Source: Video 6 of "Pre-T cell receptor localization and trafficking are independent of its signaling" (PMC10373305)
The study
The authors express the complete preTCR, or the mature αβTCR for comparison, in HEK293T cells, a non-immune line, and examine where the receptors go in the cell.

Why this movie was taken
It follows surface-labelled preTCR alongside two compartment markers. Live HEK293T cells transiently express preTCR with GFP on the extracellular end of TCRβ (GFP channel not shown), mScarlet-RAB7A (late endosomes) and LAMP1-BFP (lysosomes). An AF647-labelled anti-GFP nanobody, added to the medium at t = 0, binds the extracellular GFP and cannot enter cells unless bound to receptor. Four panels, left to right: nanobody, RAB7A, LAMP1 (all greyscale), and overlay (nanobody red, RAB7A green, LAMP1 blue). Spinning-disk confocal, 37°C. The 60 frames are clocked 00:01 to 01:00, read here as hours:minutes because the methods give one image per minute over 40–60 min; the caption instead says 1 frame/s. Scale bar 10 µm.

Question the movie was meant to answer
Where is the nanobody signal over time, and does its position relative to RAB7A and LAMP1 change or stay the same?

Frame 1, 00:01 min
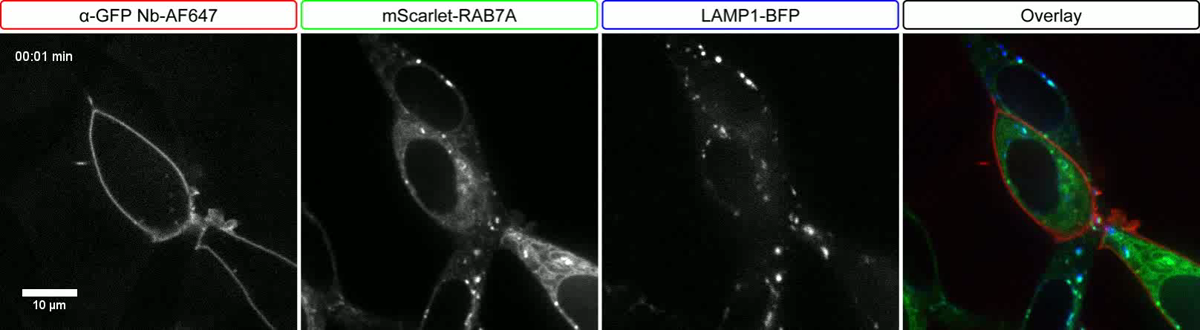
The preTCR pairs TCRβ with the invariant pTα chain, together with the CD3 and ζ subunits, and normally reports successful β-chain rearrangement in developing thymocytes. In T cells, preTCR is known to be scarce at the surface and to be internalized. HEK293T cells lack the T cell signalling machinery, so any uptake here would probably rely on general endocytic machinery. Because the nanobody cannot cross the membrane, it tags only receptors that reach the surface, and any signal inside must have been carried in with them. Endocytosed cargo can recycle or pass through RAB7A-positive late endosomes to LAMP1-positive lysosomes; the experiment asks whether the preTCR takes that second route.

At this first minute the labelled receptor is almost entirely at the plasma membrane. Nanobody outlines an oval cell and its tapered neighbour, including the ruffled protrusions where they meet, while their interiors are nearly dark apart from a few faint specks. Adjacent cells with RAB7A or LAMP1 but no rim probably display little or no receptor, making them useful controls. RAB7A is partly diffuse and partly on puncta, many sharing LAMP1, so the degradative compartments already exist but are essentially free of nanobody. A few overlapping spots at the crowded cell contact are ambiguous, since surface membrane lies against the vesicles there.

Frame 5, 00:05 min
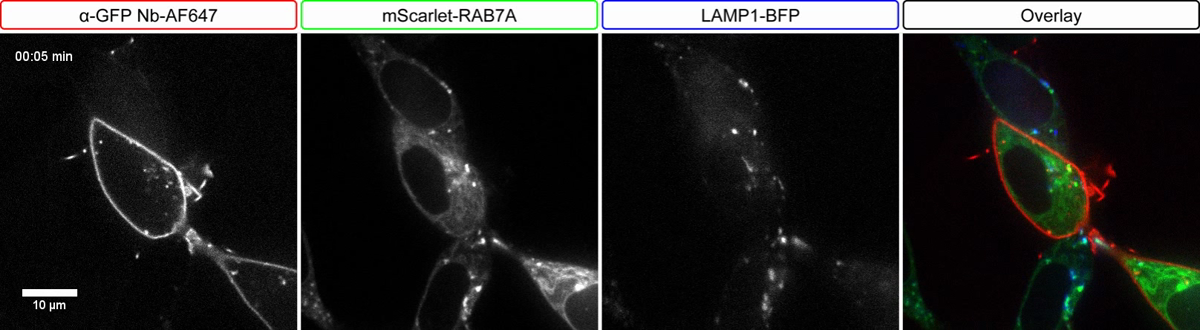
The preTCR is now being internalized: within about four minutes of the first image, the oval cell goes from an almost dark interior to a cluster of nanobody puncta in the cytoplasm beside its nucleus. The puncta begin as a few faint specks and become clearly more numerous at minutes 4 to 5, and the tapered neighbour gains a few too. Cells without a labelled rim stay essentially free of puncta, which argues for receptor-bound entry over fluid uptake. Crosslinking is an unlikely trigger, since a nanobody is normally monovalent.

Most puncta are probably early endosomes, though no early marker is imaged. A few already coincide with RAB7A spots, notably near the membrane facing the protrusions, while convincing LAMP1 overlap is scarce, so some cargo may be reaching late endosomes but little has reached lysosomes. The rim persists and looks brighter, consistent with continued nanobody binding, perhaps including newly arriving receptors. The cell's receptor-bearing protrusions reshape from minute to minute, but nothing links them to uptake.

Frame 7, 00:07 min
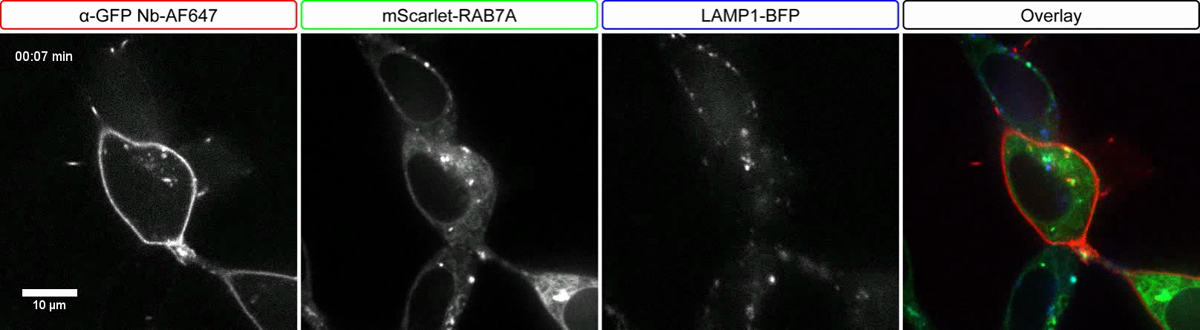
The internalized preTCR is now probably entering late endosomes: in the oval cell, several of the brighter nanobody puncta lie on or directly against RAB7A spots, one group just beneath the upper membrane and another deeper beside the nucleus. Similar overlap appears in the tapered neighbour at minute 6. Endosomes commonly gain RAB7A as they mature, and such maturation or fusion with existing late endosomes could produce this overlap; individual vesicles move too far between images to tell which. Some pairs sit side by side rather than coinciding, which could mean docking, separate endosomal domains, or movement between channel exposures.

LAMP1 is weak at these brighter puncta. The strongest RAB7A/LAMP1 cluster beside the nucleus carries little nanobody, so delivery to lysosomes still looks limited. The membrane rim stays strong, so most labelled receptor remains at the surface. The oval cell bulges while its side protrusions largely leave the plane, without an obvious change in uptake.

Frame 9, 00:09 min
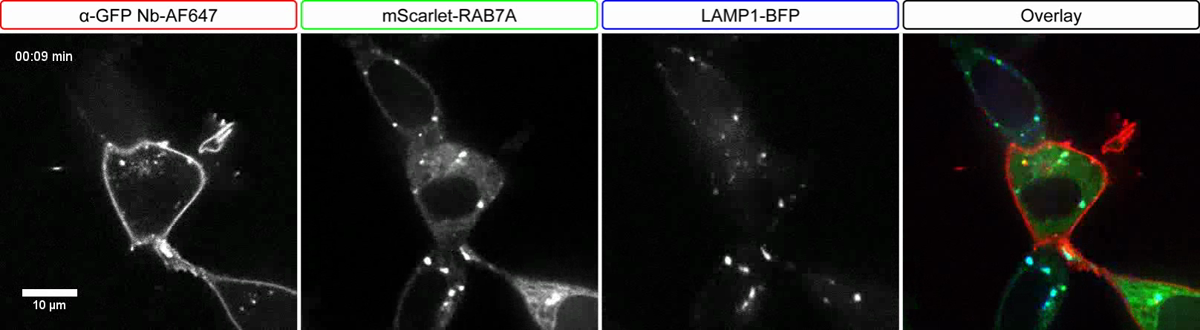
The oval cell's internalized preTCR brightens at minute 8 and dims again by minute 9, with no net advance toward lysosomes. At minute 8 about twice as much nanobody lies in puncta as a minute earlier, including bright ones on RAB7A beneath the upper membrane and one deeper in the cytoplasm. By minute 9 mostly fine puncta remain, and the brightest punctum partly overlaps RAB7A with little LAMP1. The nuclear outline also changes between these images, so a focus shift probably explains much of the dip. The brightest RAB7A/LAMP1 compartments, including one beside the nucleus, carry little nanobody, so cargo is probably still upstream of most lysosomes.

The tapered neighbour's puncta now meet its late organelles: a short row lies on a RAB7A body with faint LAMP1 beside the nucleus at minute 8, and at minute 9 one punctum abuts a compact RAB7A/LAMP1 body rather than filling it. Docking is possible, but delivery is not shown. A three-channel coincidence at the cell contact is ambiguous because labelled surface membrane surrounds it.

The oval cell extends a receptor-rich, sheet-like protrusion by minute 8; its apparent separation at minute 9 may only mean that the connection lies out of plane. LAMP1 spots brighten even in the unlabelled neighbour, probably through focus or vesicle movement rather than receptor arrival.

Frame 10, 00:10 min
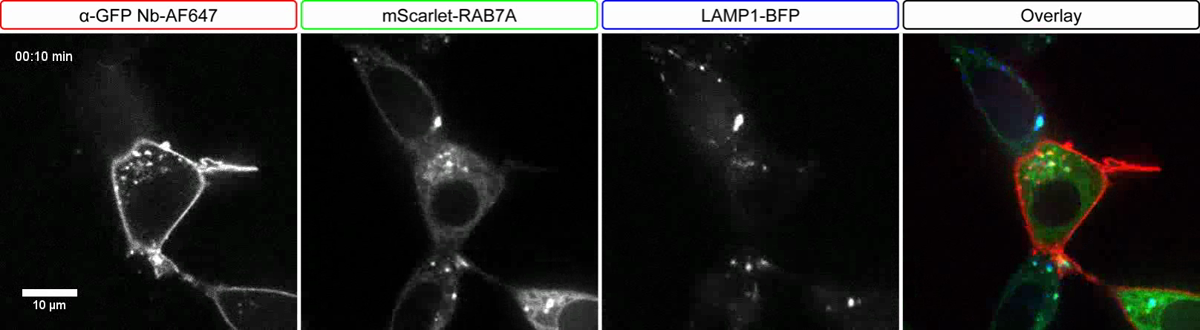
The internalized preTCR in the oval cell is again seen in several bright compartments, many of them RAB7A-positive, at about the level reached at minute 8. They crowd the cytoplasm between the nucleus and the upper membrane, and many coincide with or touch RAB7A spots, although the share of cargo on RAB7A is no higher than a minute ago. The nuclear outline changes and the RAB7A/LAMP1 body beside it disappears, so the rebound is probably largely a return of the cargo-rich region to the focal plane. Continued uptake or fusion into larger endosomes may add to it, but this one-minute change cannot show that.

Faint LAMP1 spots lie within the same cluster, so limited lysosomal delivery is possible, but RAB7A overlap is much clearer. The unlabelled upper neighbour shows a very bright RAB7A/LAMP1 body without matching nanobody, which argues against bleed-through or fluid uptake. The tapered neighbour shows fewer puncta in this plane.

The rim remains strong, so a large surface pool persists. The receptor-rich protrusion is visibly joined to the oval cell again, supporting an out-of-plane connection at minute 9.

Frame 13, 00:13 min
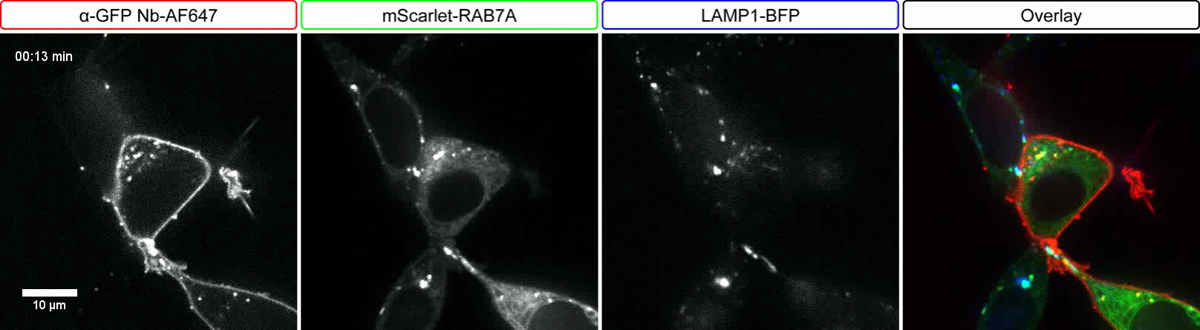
The internalized preTCR is staying with RAB7A-positive endosomes, and its cargo appears to be gathering into fewer, larger ones. In the oval cell, the scattered bright puncta give way by minute 12 to a clumped body near the upper membrane where nanobody and RAB7A coincide strongly; at minute 13 an elongated version sits among smaller puncta. Endosome fusion or tethering could produce this, though separate vesicles crowding together would look the same.

LAMP1 does not follow this pattern. At minute 12, RAB7A/LAMP1 bodies under the membrane and beside the nucleus carry little nanobody, and the specks near the cargo cluster at minute 13 are faint. RAB7A overlap therefore still exceeds clear lysosomal delivery.

The tapered neighbour also gains RAB7A-associated nanobody puncta in its cell body. Elongated RAB7A/LAMP1 compartments now line its narrow process, so the ambiguous signal at the contact probably includes its organelles, but the flanking labelled membrane still prevents assigning cargo to them. Both cells keep a strong surface pool.

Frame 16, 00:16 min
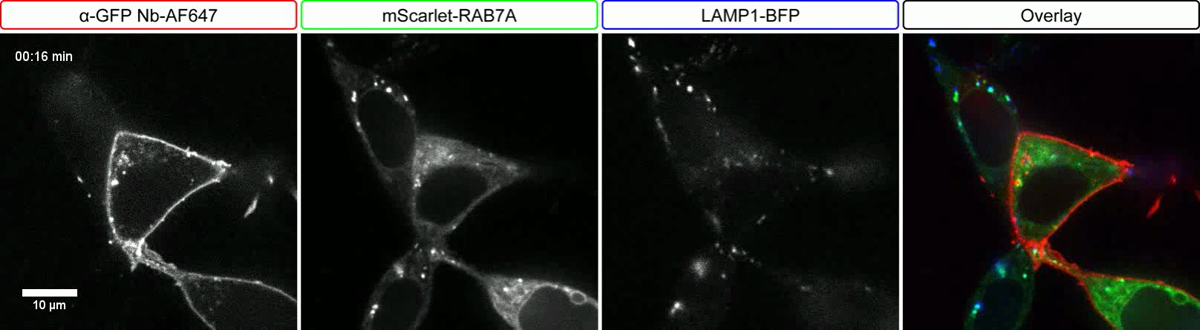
The internalized preTCR remains partly in RAB7A-positive endosomes, but the gathering into fewer, larger ones has not lasted. In the oval cell, a bright nanobody/RAB7A body persists near the upper membrane at minute 14, then gives way to scattered puncta. By minute 16 most cargo is a finer cluster, with one bright RAB7A-associated punctum between the nucleus and the side membrane. The earlier clump was therefore probably at least partly transient crowding or tethering, though vesicles leaving the plane could also explain its loss; LAMP1 bodies in the unlabelled lower neighbour blur by minute 16, suggesting a focus change.

Lysosomal delivery still shows no clear rise: at minute 14 a RAB7A/LAMP1 body above the nucleus carries little nanobody, as do LAMP1 spots below it at minute 15.

The oval cell draws out into a point while its surface pool stays strong. The tapered neighbour shows a RAB7A-ringed vacuole beside its nucleus, without obvious nanobody.

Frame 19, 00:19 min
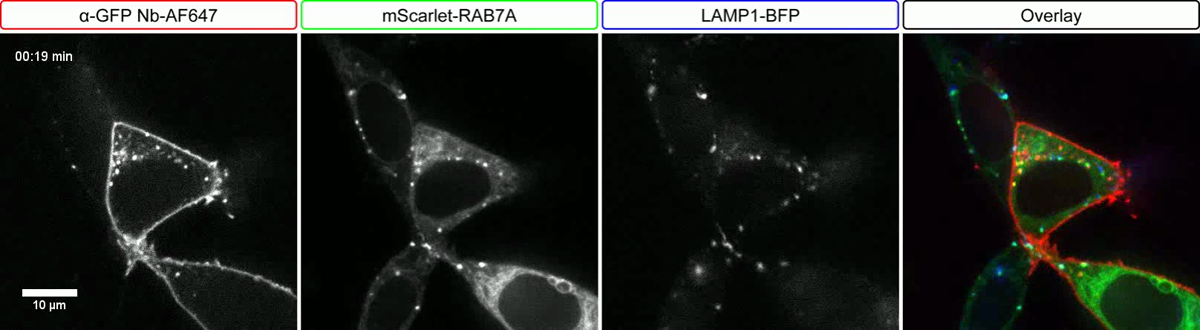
The internalized preTCR is spreading through more of the oval cell, and some now probably reaches LAMP1-positive compartments. Nanobody puncta, clustered near the side membrane at minute 16, brighten and by minute 19 also form a row along the upper edge of the nucleus toward the drawn-out tip. RAB7A and LAMP1 vesicles occupy the same row: some cargo puncta coincide with RAB7A, while several LAMP1-rich spots lie between them with little nanobody. Transport along microtubules could bring these organelles together, but a small focus shift could also reveal this row.

The tapered neighbour gives the clearest sign of lysosomal delivery so far: at minute 18, a bright punctum beside its nucleus, well away from the labelled membrane, carries all three signals. LAMP1 also marks late endosomes, so this need not be a mature lysosome. By minute 19 that punctum is no longer evident there, and a nearby nanobody spot has little LAMP1. RAB7A overlap still predominates, and both rims remain strong.

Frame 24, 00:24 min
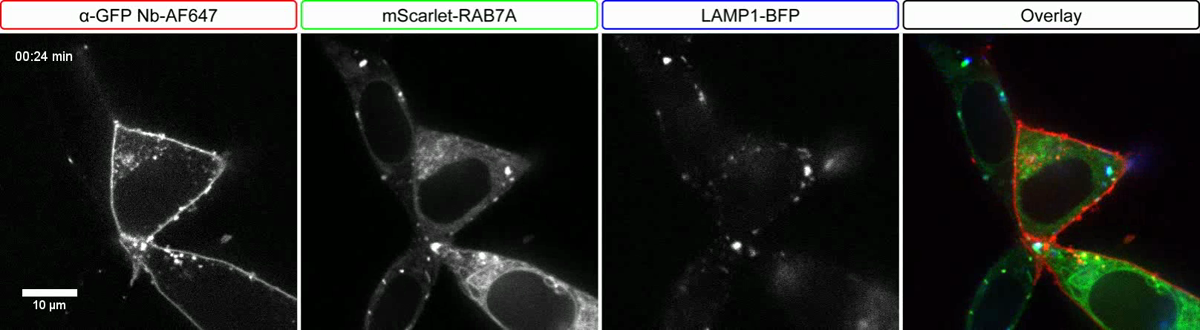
The oval cell's internalized preTCR now reaches LAMP1-positive late compartments more convincingly, but only in some of them. At minute 20 a bright body just above the nucleus, clear of the surface membrane, carries nanobody, RAB7A and LAMP1; similar bodies appear near the tip at minute 22 and above the nucleus at minute 23. By minute 24, however, the brightest RAB7A/LAMP1 body near the tip holds little nanobody. Cargo probably enters these organelles unevenly, through maturation or fusion, and most of the visible puncta remain a finer cluster between the nucleus and the far side membrane. The row along the nucleus is gone by minute 21, so it was transient or left the plane.

The tapered neighbour has gathered several nanobody puncta beneath its membrane by minute 24, many overlapping RAB7A and few LAMP1. A large three-channel body at the contact stays ambiguous. Both rims persist. Thin receptor-rich fibres appear beyond the oval cell at minute 20, resembling filopodia or retraction fibres, and most disappear within a minute.

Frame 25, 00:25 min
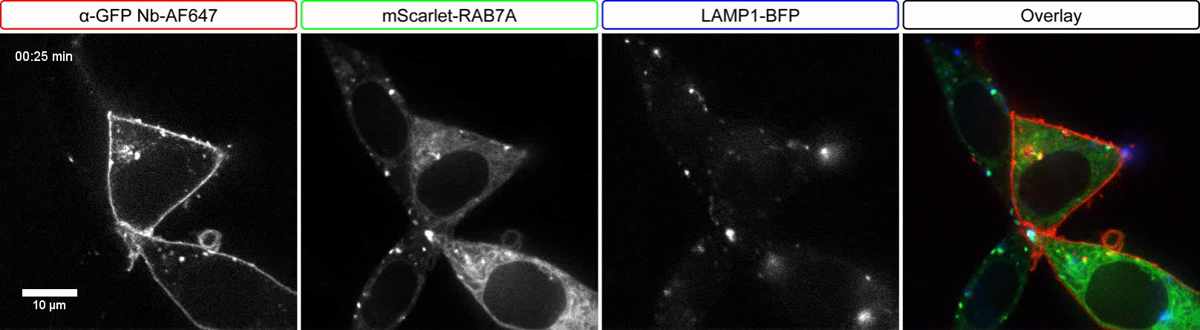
The internalized preTCR still sits mainly in RAB7A-positive, LAMP1-poor endosomes, without further net delivery to lysosomes. In the oval cell, the finer cargo cluster between nucleus and side membrane gains brighter puncta, one of them strongly RAB7A-positive against the nuclear edge with little LAMP1. Endosome fusion or crowding could produce this, as could a change in focal plane: the large RAB7A/LAMP1 body near the tip has left view, while a blurred LAMP1 signal brightens at the tip.

The tapered neighbour keeps RAB7A-associated cargo beneath its membrane and one bright punctum deeper inside, though fewer puncta are in plane. The large body at the contact remains RAB7A/LAMP1-rich but now shows less nanobody, weakening the case that it holds much cargo.

Beside this cell, a hollow ring carries nanobody and faint RAB7A where a small patch lay a minute earlier. It is probably a curled or cup-shaped protrusion with thin cytoplasm; nothing shows it being taken up.

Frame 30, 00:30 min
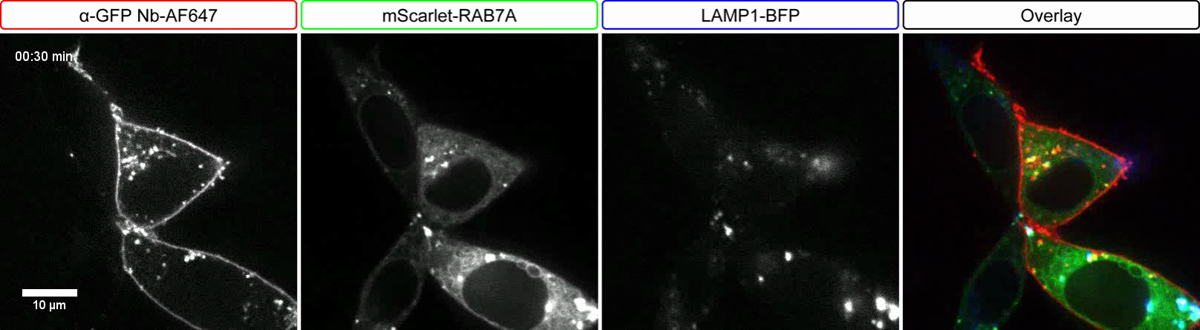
The tapered neighbour's internalized preTCR is now reaching LAMP1-positive late compartments, while the oval cell's stays mainly in LAMP1-poor endosomes. On the tapered cell's far nuclear side, well inside the membrane, a large RAB7A/LAMP1 body comes into focus at minute 26 with bright nanobody puncta on and against it. It has one punctum at minute 27, and several such bodies carry nanobody at minute 30. They blur at minutes 25 and 28, so cargo may have arrived earlier than it is seen.

This cell may also use macropinocytosis: its ring-shaped protrusion, about 4 µm wide, collapses onto the cell by minute 27 as two hollow compartments edged with nanobody and RAB7A appear just beneath. One large hollow is seen at minute 28 and a thinner one at 29. Membrane folding in and sealing could explain this, though closure is not resolved. At minute 30 a bright three-channel body lies near that site, but a link is unproven. The elongated RAB7A/LAMP1 body nearer the contact at minute 29 carries little nanobody.

In the oval cell, the cargo cluster brightens at minute 26, fades by 29 and brightens again at 30, when many puncta along the upper nuclear edge overlap RAB7A and few LAMP1. The smaller nuclear outline at minute 30 suggests that focus contributes. Both rims persist.

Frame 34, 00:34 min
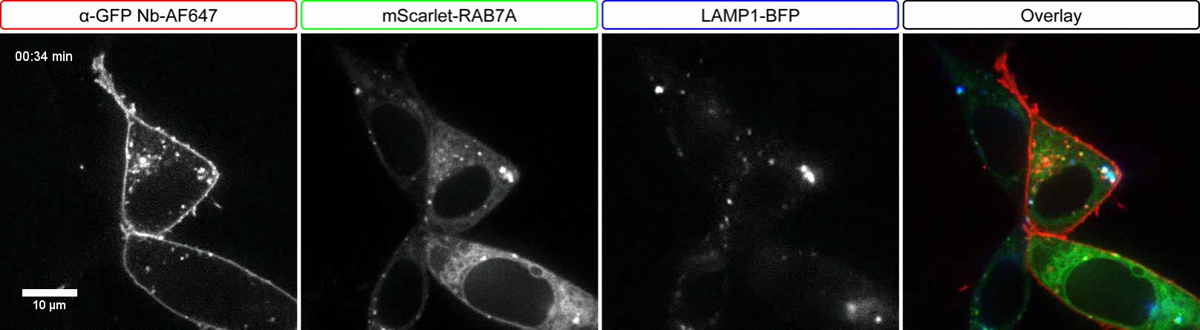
The oval cell's internalized preTCR now shows its clearest arrival in LAMP1-positive late compartments. At minute 31 a compact body above the nucleus carries all three signals, while the LAMP1 cluster at the tip holds only one nanobody spot. By minute 33 the body above the nucleus and several tip bodies contain nanobody and RAB7A, and at minute 34 some cargo remains at the tip as distinct puncta just inside the membrane, next to bodies with less nanobody. About a quarter to two-fifths of the punctate nanobody lies on LAMP1 spots at minutes 31, 33 and 34, against about a tenth at minute 30. Fusion of cargo-bearing endosomes with LAMP1 organelles, or their maturation, could produce this. The tip's LAMP1 signal was blurred at minute 30, however, so refocusing probably reveals some existing overlap, and the delivery rate cannot be read from it.

Delivery remains partial: the finer cluster between nucleus and side membrane persists with little LAMP1. The tapered neighbour keeps cargo in its large RAB7A/LAMP1 bodies beyond the nucleus, most clearly at minute 32, where several nanobody spots lie within one. They dim as LAMP1 blurs at minutes 33 to 34, which fits a focus change rather than cargo loss. The unlabelled upper neighbour's bright RAB7A/LAMP1 body lacks nanobody, again arguing against bleed-through. Both rims persist.

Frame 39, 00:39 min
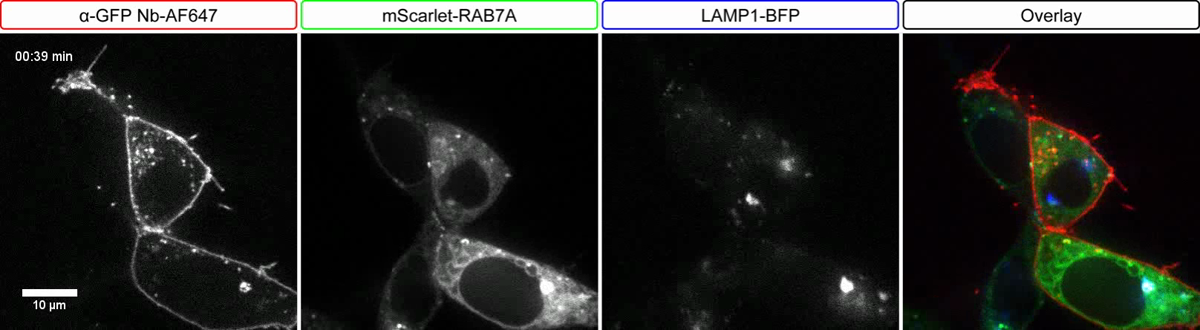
The internalized preTCR is now held in LAMP1-positive late compartments of both labelled cells, still only in part. In the oval cell, the tip bodies seen at minute 34 appear as a compact three-channel body beside the nucleus at minute 35; it carries weaker nanobody at minute 37 and is bright again at minute 38. Clustering or fusion of cargo-bearing organelles could explain this. At minute 36 its RAB7A and nanobody fade together, and at minute 39 its LAMP1 blurs, so focus drift probably hides the body rather than cargo leaving it.

The tapered neighbour again shows its cargo-bearing late compartment: at minute 39 a large body beside its nucleus, well inside the membrane, carries all three signals. LAMP1 bodies in this region already held nanobody at minutes 26 to 32 and blurred in between, so this is more likely a return to focus than a new delivery, though the individual organelle cannot be followed.

The finer cluster persists, partly RAB7A-positive and LAMP1-poor, and a RAB7A/LAMP1 body on the nucleus's other side at minute 37 holds little nanobody while both its markers are sharp. Both rims remain strong. The oval cell's long receptor-rich protrusion bunches at its far end, without an evident link to uptake.

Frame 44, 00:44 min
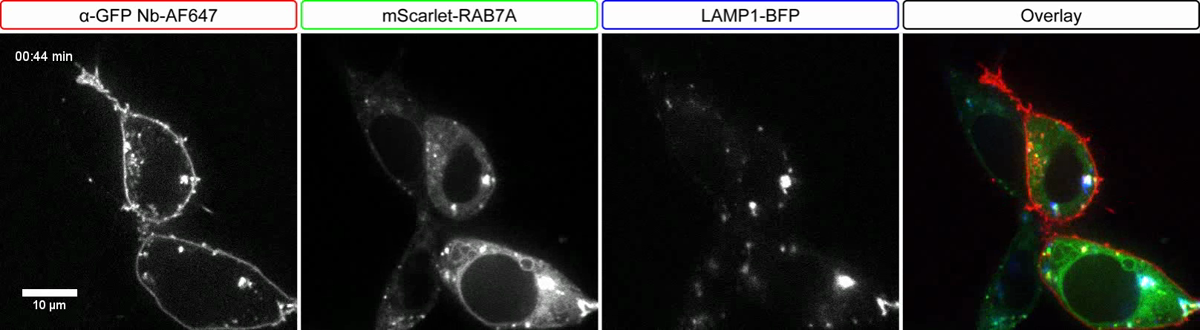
The preTCR's LAMP1-positive late compartments now hold cargo repeatedly in the oval cell, while a separate pool stays in earlier endosomes. At minute 41 a compact body above the nucleus carries all three signals beside a LAMP1-rich one with much less nanobody. Because both are in focus together, this supports real differences in cargo loading; by minute 42 they touch, although fusion is not resolved. On the opposite side of the nucleus, near the contact, a RAB7A/LAMP1 body carries nanobody over part of its extent at minutes 40 to 42. A body there at minute 37 had little, so it may have taken up cargo, unless this is another organelle entering the plane. Together, more than two-fifths of the punctate nanobody lies on LAMP1 spots at minutes 41 and 42.

LAMP1 blurs at minute 43, and a three-channel body reappears between nucleus and side membrane at minute 44. It may be an earlier one moved or another entering focus.

The tapered neighbour keeps its three-channel body beside the nucleus throughout, with nanobody dimming only briefly at minute 40. Its smaller peripheral puncta mostly pair with RAB7A. Nanobody also marks a RAB7A/LAMP1 spot in the unlabelled lower neighbour at minute 41, so that cell takes up a little.

The oval cell's finer cluster persists, LAMP1-poor, and both rims stay strong. This cell rounds its pointed tip and draws back from its neighbour, leaving receptor-rich strands, probably retraction fibres.

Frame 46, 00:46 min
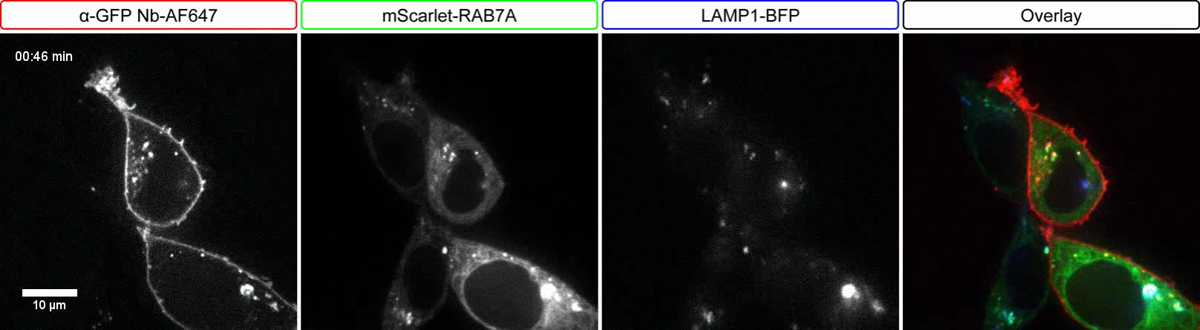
The oval cell's internalized preTCR is now gathered in brighter late endosomes beside the nucleus, and some of the previously LAMP1-poor cluster is gaining LAMP1. Fine puncta give way at minute 45 to larger RAB7A-positive ones, and by minute 46 several compact bodies near the upper nuclear edge carry nanobody and RAB7A with weak LAMP1, as does a smaller punctum farther along the nucleus. Fusion or maturation would fit. However, minute 44's large three-channel body blurs to a mainly LAMP1 glow, so refocusing may instead reveal existing overlap. At minute 45 a LAMP1-rich spot beside the cluster holds little nanobody, so loading remains uneven.

The tapered neighbour keeps its three-channel body. By minute 46 its nanobody forms a partial ring around a darker centre, suggesting receptor on the limiting membrane or smaller cargo vesicles clustered around it. Both rims remain strong. The oval cell's receptor-rich protrusion thickens into a tangle, without visible uptake there.

